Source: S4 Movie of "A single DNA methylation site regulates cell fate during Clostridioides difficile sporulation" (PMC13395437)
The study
The authors examine how DNA methylation influences sporulation in the anaerobic gut bacterium C. difficile, including the activation of σF, the earliest-acting sporulation-specific sigma factor, and what happens to sporulating cells when conditions change.

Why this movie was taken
Cells of a sigF– mutant (no functional σF) from a culture grown under sporulation-inducing conditions were placed on an agarose pad with nutrient-rich medium in a sealed anaerobic chamber and filmed at 37 °C. Wild-type and sigE– cultures were filmed the same way for comparison; this is replicate 2 for sigF–. Left panel: FM 4-64, a membrane stain, in grey. Right panel: the same field, FM 4-64 in cyan merged with phase contrast. There is no reporter of sigma factor activity. The methods give 2.5 min between images; the file has 63 frames. No clock or scale bar is visible in the frames supplied, and the exact start time after transfer is not stated.

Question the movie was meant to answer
What do individual cells from a sporulating culture lacking σF do after transfer to nutrient-rich conditions, and does this differ between cells?

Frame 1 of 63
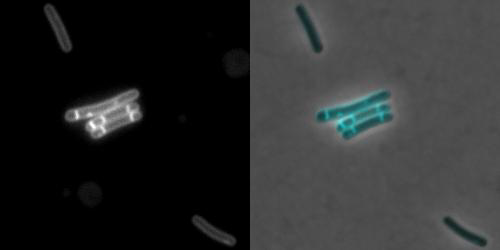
These are *C. difficile* rods that can begin making a spore but cannot carry it through. Normally, starvation signals acting through Spo0A shift division from midcell to near one pole, producing a small forespore and a large mother cell. σF then switches on in the forespore and signals to the mother cell, where σE drives engulfment; in *Bacillus subtilis*, σE also helps prevent a septum at the opposite pole. Without σF, cells can still build the polar septum, which lies upstream, but development should stall there.

The field already holds two kinds of cell. Three clustered rods have entered sporulation: FM 4-64 marks bright membranes across their ends. The longest has one polar septum, plus an unexplained membrane focus along its side. The two shorter neighbours appear septate at both poles, the disporic form expected when the second-septum block fails, and one seems to have an extra septum at one end. No forespore is clearly engulfed. The two isolated rods show only a faint, continuous outline and no septum, so they are probably uncommitted, though they could have started the programme without yet dividing.

The experiment asks whether rich medium lets each type resume growth, and whether polar septation, even without σF, holds a cell back.

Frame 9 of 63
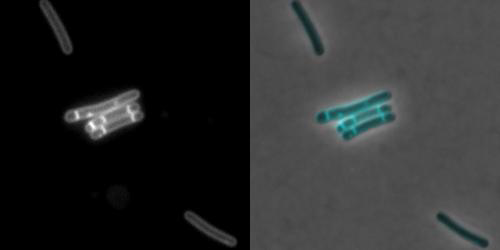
The two unseptated rods have resumed growth, while the polar-septated cells have not. Over about 20 minutes each isolated rod lengthens steadily by roughly 15–20%, keeping its width and a continuous membrane outline with no division septum yet. Elongation is already visible within the first few frames, so any lag after transfer was short or came before filming. Rich medium is probably fuelling new wall and membrane synthesis along the cell body. This supports reading these cells as uncommitted, or at a stage they can still leave.

The three septated cells share the same pad, yet their lengths barely change. FM 4-64 shows their polar septa still in place, neither curving into engulfment nor dissolving, as expected without σF. If the difference persists, the block on growth would lie at or before polar septation, independent of σF. Slow recovery or lost viability remain possible, although none of these cells has visibly lysed.

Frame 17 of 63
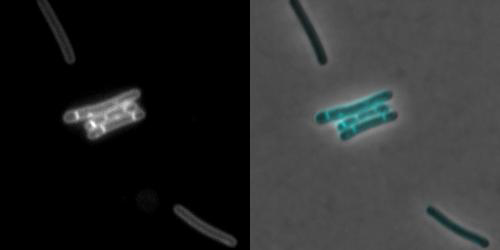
The two unseptated rods keep growing, while one polar-septated cell now appears to be failing. The rod whose whole length is in view gains roughly another 20% in about 20 minutes, slightly faster than before, still without a septum. The other extends beyond the field, but its visible end advances too. Sustained wall and membrane synthesis in both strengthens the reading that they can still leave the sporulation programme.

In the middle disporic cell, the large central compartment, paler in phase than its neighbours from the start, narrows abruptly at about frame 12. FM 4-64 becomes irregular inside it, and the septum at one end shifts and tilts toward it. This is probably the mother cell losing turgor, so that the still-pressurised small compartment pushes the septum inward, although tilting or compression between neighbours could contribute. The cause is unclear. The mother compartments of its two septated neighbours stay phase-dark and barely lengthen, so arrest does not immediately mean death. The small polar compartments at one end of each neighbour, however, have begun to lengthen slowly, by roughly 10–15% over this interval.

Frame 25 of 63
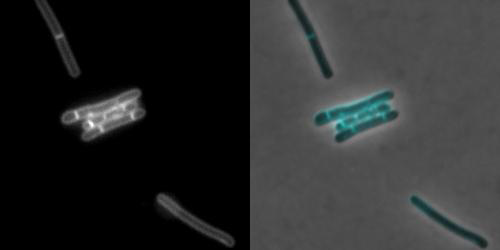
The unseptated rods have moved from elongation into division, while growth among the septated cells is clearest in their small polar compartments. In the rod that runs out of the field, FM 4-64 reveals a crosswall that is faint around frame 20–21 and clear by frame 22, so it closes within a few images. It lies several times farther from the visible end than the polar septa do, which suggests ordinary vegetative division, though midcell cannot be confirmed. The other rod lengthens by roughly another quarter, still undivided.

In the lower disporic cell, one small compartment extends outward by about a fifth, close to the rods' own pace, and the one at its opposite end and the longest cell's polar compartment by about 10–15%, while the mother compartments gain only a few percent. The block therefore seems to differ between compartments rather than covering the whole septated cell. Probably, without σF, a forespore-sized compartment with a chromosome keeps vegetative capacity: in *B. subtilis* lacking σF, the two forespores of such cells each hold a full chromosome and regrow in rich medium (PMC5104909). The middle cell remains damaged without clear further collapse.

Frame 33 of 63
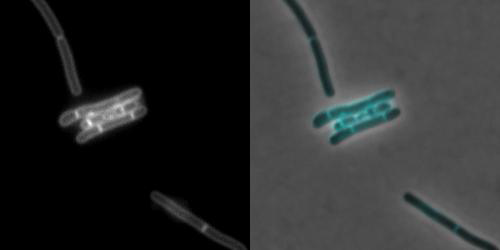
Both unseptated rods have now divided, and outgrowth from the septated cells continues from their small compartments. In the rod whose whole length was in view, FM 4-64 reveals a faint crosswall by frame 28 that is distinct one image later. It lies close to midcell, as expected for vegetative division rather than sporulation. In the other rod, the visible daughter lengthens by roughly a third over this interval, so growth continues through division; the daughters remain attached.

The lower disporic cell's leading small compartment extends by about another quarter and the longest cell's polar compartment by about a sixth, while both mother compartments gain only a few percent. This strengthens the idea that the block lies mainly in the mother cell. It probably reflects mother-cell changes set before or at polar septation.

The middle cell's mother compartment stays pale and disordered, but from about frame 29 FM 4-64 outlines a box-like, membrane-bound compartment in it, beside the septum at its far end. This is probably mother-cell membrane resealing around part of the contents. The small compartment beyond that septum remains phase-dark and also lengthens slowly, so damage has not spread across the septum.

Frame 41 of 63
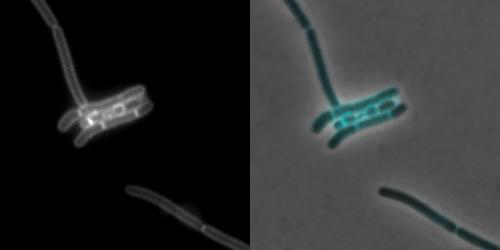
The daughters of the uncommitted rods now grow fast and begin reshaping their shared division sites into new poles. In about 20 minutes, each daughter fully in view lengthens by roughly 40–50%; the membrane narrows at both crosswalls, and a phase notch opens there, although the daughters remain linked. This is probably wall remodelling and splitting at the septum, the usual end of vegetative division.

Outgrowth from the sporulating cells also continues. The two leading polar compartments each extend by about another third, while the mother compartments behind them hardly lengthen. These outgrowths now stain more weakly than their mothers, probably because new membrane dilutes FM 4-64. Both bend away from the mother's axis, the lower cell's a short way beyond its septum; the longest cell's may be pushed by the vegetative rod that reached it around frames 34–36. The lower cell's opposite compartment grows more slowly, so escape is uneven even within one cell.

In the middle cell, the small far-end compartment stays phase-dark and continues to lengthen slightly, and the box-like compartment beside it persists, suggesting sealed membrane within a failing mother.

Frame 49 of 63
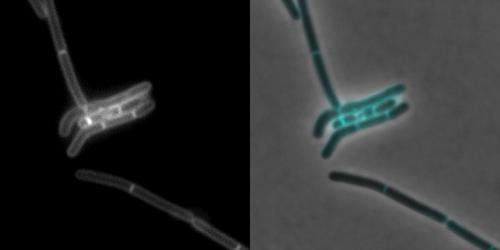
The uncommitted lineage has entered a second round of division. FM 4-64 shows crosswalls close to midcell in one daughter of each rod, at most faint at frame 42 and clear by frame 44, roughly 35–55 min after the first crosswalls. These cells are therefore in repeated vegetative cycles. In the rod touching the cluster, the older division site gives way around frames 45–48 and the sisters' new poles slide past each other; the other rod's daughters stay end to end.

The lower disporic cell's outgrowth extends by more than a third, and its slower opposite compartment by about a quarter, so both ends escape, at different rates. The mother compartment between them, which had crept up in length, now shortens by about 10% after frame 44, probably because it is losing turgor. The longest cell's outgrowth also extends, curving further. Neither outgrowth has divided, probably because both remain well below vegetative division length.

The middle cell's far-end compartment now clearly grows too, by roughly a quarter, pressing the box-like compartment back into the collapsed mother. All three septated cells therefore have at least one small compartment growing out.

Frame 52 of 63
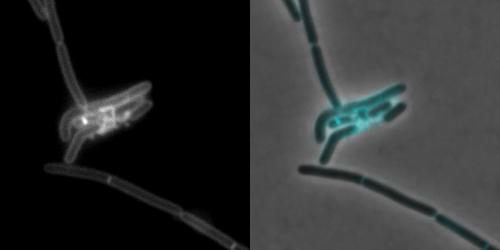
The lower disporic cell's mother compartment now lyses, while the small compartments at both its ends survive. Failure starts locally: by frame 50 small membrane bulges appear along its outer side beside one polar septum, spread slightly by frame 51, and by frame 52 the compartment has lost its phase-dark contents and outline, leaving bright, irregular FM 4-64 debris. Probably the wall gave way near the septum and turgor drove membrane out before collapse. Wall hydrolases, or strain where the outgrowth bends, could have weakened it; the trigger is not visible.

Both small compartments stay phase-dark with smooth membranes, so their septa evidently sealed them off as independent cells. This is the second failing mother, whereas the longest cell's remains intact and non-growing. Non-growth can therefore precede death by hours, at different times in different cells.

The uncommitted lineage continues unaffected: the terminal daughter below the cluster gains 10–15%, and the newer crosswall in the other rod begins to notch and split.

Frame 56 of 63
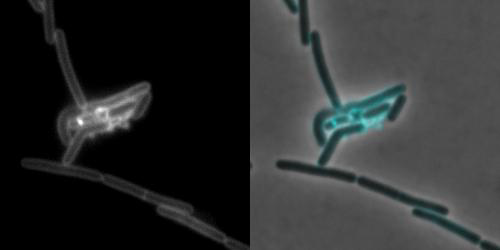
The uncommitted lineage is now cycling quickly, separating sisters and starting another division. In the chain below the cluster, the older junction gives way around frames 53–54 and the new poles slide past each other as both sides elongate, probably because wall hydrolases cut the last shared wall. The rod above separates similarly by frames 54–55. FM 4-64 reveals a new midcell crosswall in the lower chain, faint at frame 55 and clear at 56, about 30 min after the previous one. Cells beside it gain about 20–25% in 10 min, a rate that fits this interval.

The lower disporic cell's two small compartments now grow almost as fast. The larger outgrowth lengthens by about 20% in 10 min, its inner end reaching into space left by the lysed mother, and phase-dark cytoplasm runs unbroken round its bend. The opposite compartment swings away, probably because collapse removed its anchor, and gains about 17%. Growth of both after the mother's lysis supports their independence.

In the middle cell, the far-end compartment also lengthens, by about a fifth, and pushes the box-like compartment, which keeps phase-dark contents, toward the cell's other end.

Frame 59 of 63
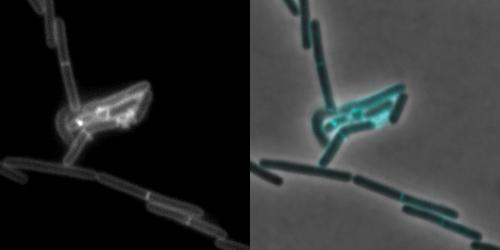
The lower disporic cell's larger outgrowth now appears to be dividing, so a forespore-sized compartment has probably returned to the vegetative cycle. It gains roughly 15% in 7.5 min, its inner end pushing about one cell width further through its mother's debris, and by frame 59 FM 4-64 marks a line across the bend, about midway along it. This is probably a new crosswall, although adherent debris could contribute. The outgrowth divides, if it does, at about three-quarters of the length of the vegetative rods now dividing, and division would imply that it carries a working chromosome and division machinery. The opposite compartment gains about 10%, and the middle cell's far-end compartment stays long and phase-dark.

Two uncommitted descendants, the rod touching the cluster and one in the lower chain, also form midcell crosswalls, faint at frame 58 and clear at 59. The lower one follows its neighbour's by only two or three images, so these relatives remain loosely synchronized. Another rod, of unknown ancestry, advances into the field beside the chain. The longest cell's mother stays intact and non-growing, and its outgrowth, whose tip now meets the lower outgrowth, changes little.

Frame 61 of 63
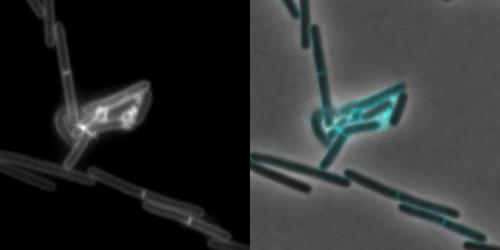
The uncommitted lineage keeps separating and growing, and its growth now pushes on the sporulating cluster. Below the cluster, two sisters still lie end to end at frame 60, but by 61 their poles slide past each other. Slow elongation probably builds compression that is released when the last shared wall or adhesion gives way. The undivided sister gains roughly 12% in 5 minutes, and the crosswalls formed at frames 56 and 59 persist without visible splitting.

Between frames 60 and 61, the rod touching the cluster also thrusts inward by about one cell width. It now lies across the junction between the longest cell's outgrowth and mother, so the two have either parted or been overlain, and it displaces the middle cell's small near-end compartment toward the lower outgrowth's bend. That compartment stays phase-dark, so it is not simply debris, though it has not grown out like the one at that cell's far end.

At the bend, the FM 4-64 line persists, which modestly strengthens the division reading, although displaced membrane overlaps the site. The lower cell's freed opposite compartment gains another 10%. The visible part of the longest cell's mother remains phase-dark and non-growing.

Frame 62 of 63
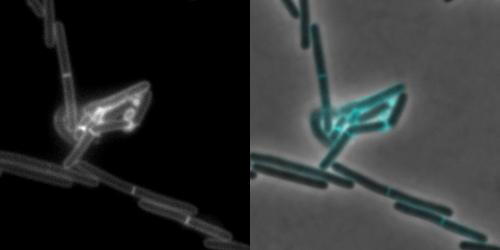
The uncommitted lineage keeps spreading by growing and sliding, with no new division visible. Below the cluster, the two sisters that lost end-to-end contact now overlap by several cell widths, and the lowest rod beside them, which came in from outside the field and may belong to another lineage, advances by about two widths. One cell's growth in 2.5 minutes could not produce that; elongation summed along a chain outside the field is probably pushing it along a path of little resistance. The sister with nearly its whole length in view gains about 5%, in line with its earlier rate. The newest FM 4-64 crosswalls persist without splitting.

The rod touching the cluster pushes slightly further in, and the middle cell's small near-end compartment shifts but stays phase-dark. In the larger outgrowth, which still lengthens, the line at the bend moves with the cell while nearby debris rearranges, which favours a real crosswall, although the two halves have not separated. The visible part of the longest cell's mother remains intact and non-growing, so the contrast between lineages holds.

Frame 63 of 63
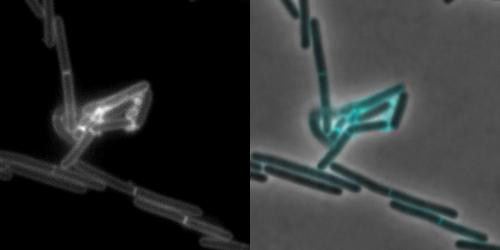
The uncommitted lineage ends the movie still growing and spreading. Below the cluster, the lowest rod, whose ancestry is unknown, advances by roughly another two cell widths with both poles now in view, so the whole rod is moving, probably pushed by growth behind it. The rod touching the cluster gains about 5%, now mostly at its free end, probably because the cluster resists its inner pole.

In the larger outgrowth, the FM 4-64 line persists at the bend while debris nearby rearranges again, so a crosswall remains likely, but the halves have not separated. The visible part of the longest cell's mother is still intact and non-growing.

Over about 155 minutes, the unseptated rods cycled repeatedly. None of the three polar-septated mothers returned to vegetative growth, and two degenerated, while at least one small compartment grew out of every septated cell. Because σF is absent, its activity cannot impose this mother-cell block. An earlier Spo0A-dependent change, a mother left without a chromosome, or residual σE, which *C. difficile* can activate in reduced amount without σF (PMC3789822), are all possible. Three septated cells without a reporter cannot distinguish them.

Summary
In *C. difficile*, starvation acting through Spo0A moves division to the pole. σF then drives forespore development and promotes σE activation in the mother cell, although some active σE forms even without σF (PMC3789822). Without σF, polar septa form, often at both poles, and engulfment is not expected (PMC3789829); none was clearly seen.

At the start, two rods were unseptated and three clustered rods had polar septa, two of them apparently at both ends. In rich medium the unseptated rods elongated within the first 20 min. They formed crosswalls by about 50 and 70 min (frames 22 and 29), again by 108 min (frame 44), and then cycled about every 30–40 min, separating and sliding apart.

The septated cells' mother compartments lengthened by at most about 15% in 85 min, while a whole unseptated rod doubled in about 70 min. The middle cell's mother collapsed from about 28 min (frame 12). The lower cell's shortened from about 110 min and lysed at about 123–128 min (frames 50–52). The visible part of the longest cell's stayed intact to 155 min. Small compartments of all three cells grew out: slowly at first, from about 25–40 min in the longest and lower cells, and clearly in the middle cell by 120 min (frame 49). After the lower mother lysed, its two small compartments grew almost as fast as the uncommitted lineage, and the larger one probably formed a crosswall by 145 min (frame 59).

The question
Individual cells differed sharply. Unseptated rods returned to vegetative growth and division (frames 9, 22, 29, 44 and 56), while no polar-septated mother did (frames 1, 25, 49 and 63). Within septated cells, small compartments escaped the block (frames 25, 33, 49 and 59), as forespores of *B. subtilis* lacking σF do in rich medium (PMC5104909). σF activity is therefore not needed for these mothers' failure to resume growth.

The movie answers the question partly. The contrast is clear here, but it rests on five starting cells from one field, and it is not absolute: in the other sigF– replicate (S3 Movie), at least one mother with a single polar septum roughly doubles in length and forms a new crosswall. Neither death before recovery nor the source of the block can be resolved. Without a reporter, unseptated cells that had already started the programme cannot be recognised.

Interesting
First, both mothers that degenerated had septa at both ends, while the singly septated mother survived. In *B. subtilis* lacking σF, each forespore of a two-septum cell holds a full chromosome and the middle is left empty (PMC5104909). That could explain non-growth and lysis in these two, but less readily the intact mother; in *C. difficile* sigF mutants, DNA stain was strong in forespores but still diffuse in the mother (PMC3789829). Confidence is low with three cells; a DNA label filmed alongside FM 4-64 would test it.

Second, escape was uneven: the lower cell's two ends grew at different rates, and the middle cell grew out at its far end while its near-end compartments, split by an extra septum and crowded by neighbours, did not clearly do so. Septum age, completeness of chromosome transfer or crowding could set this. The difference in rate is solid, the cause a guess; filming from septation with a chromosome-locus marker would help.

Third, septated cells stained two to three times more strongly with FM 4-64 from frame 1, and their outgrowths became dimmer. Sporulating envelopes may take up more dye, with growth diluting it, although clustering adds glare. Confidence is moderate; isolated cells could be quantified, with dye replenished or a second membrane dye used.

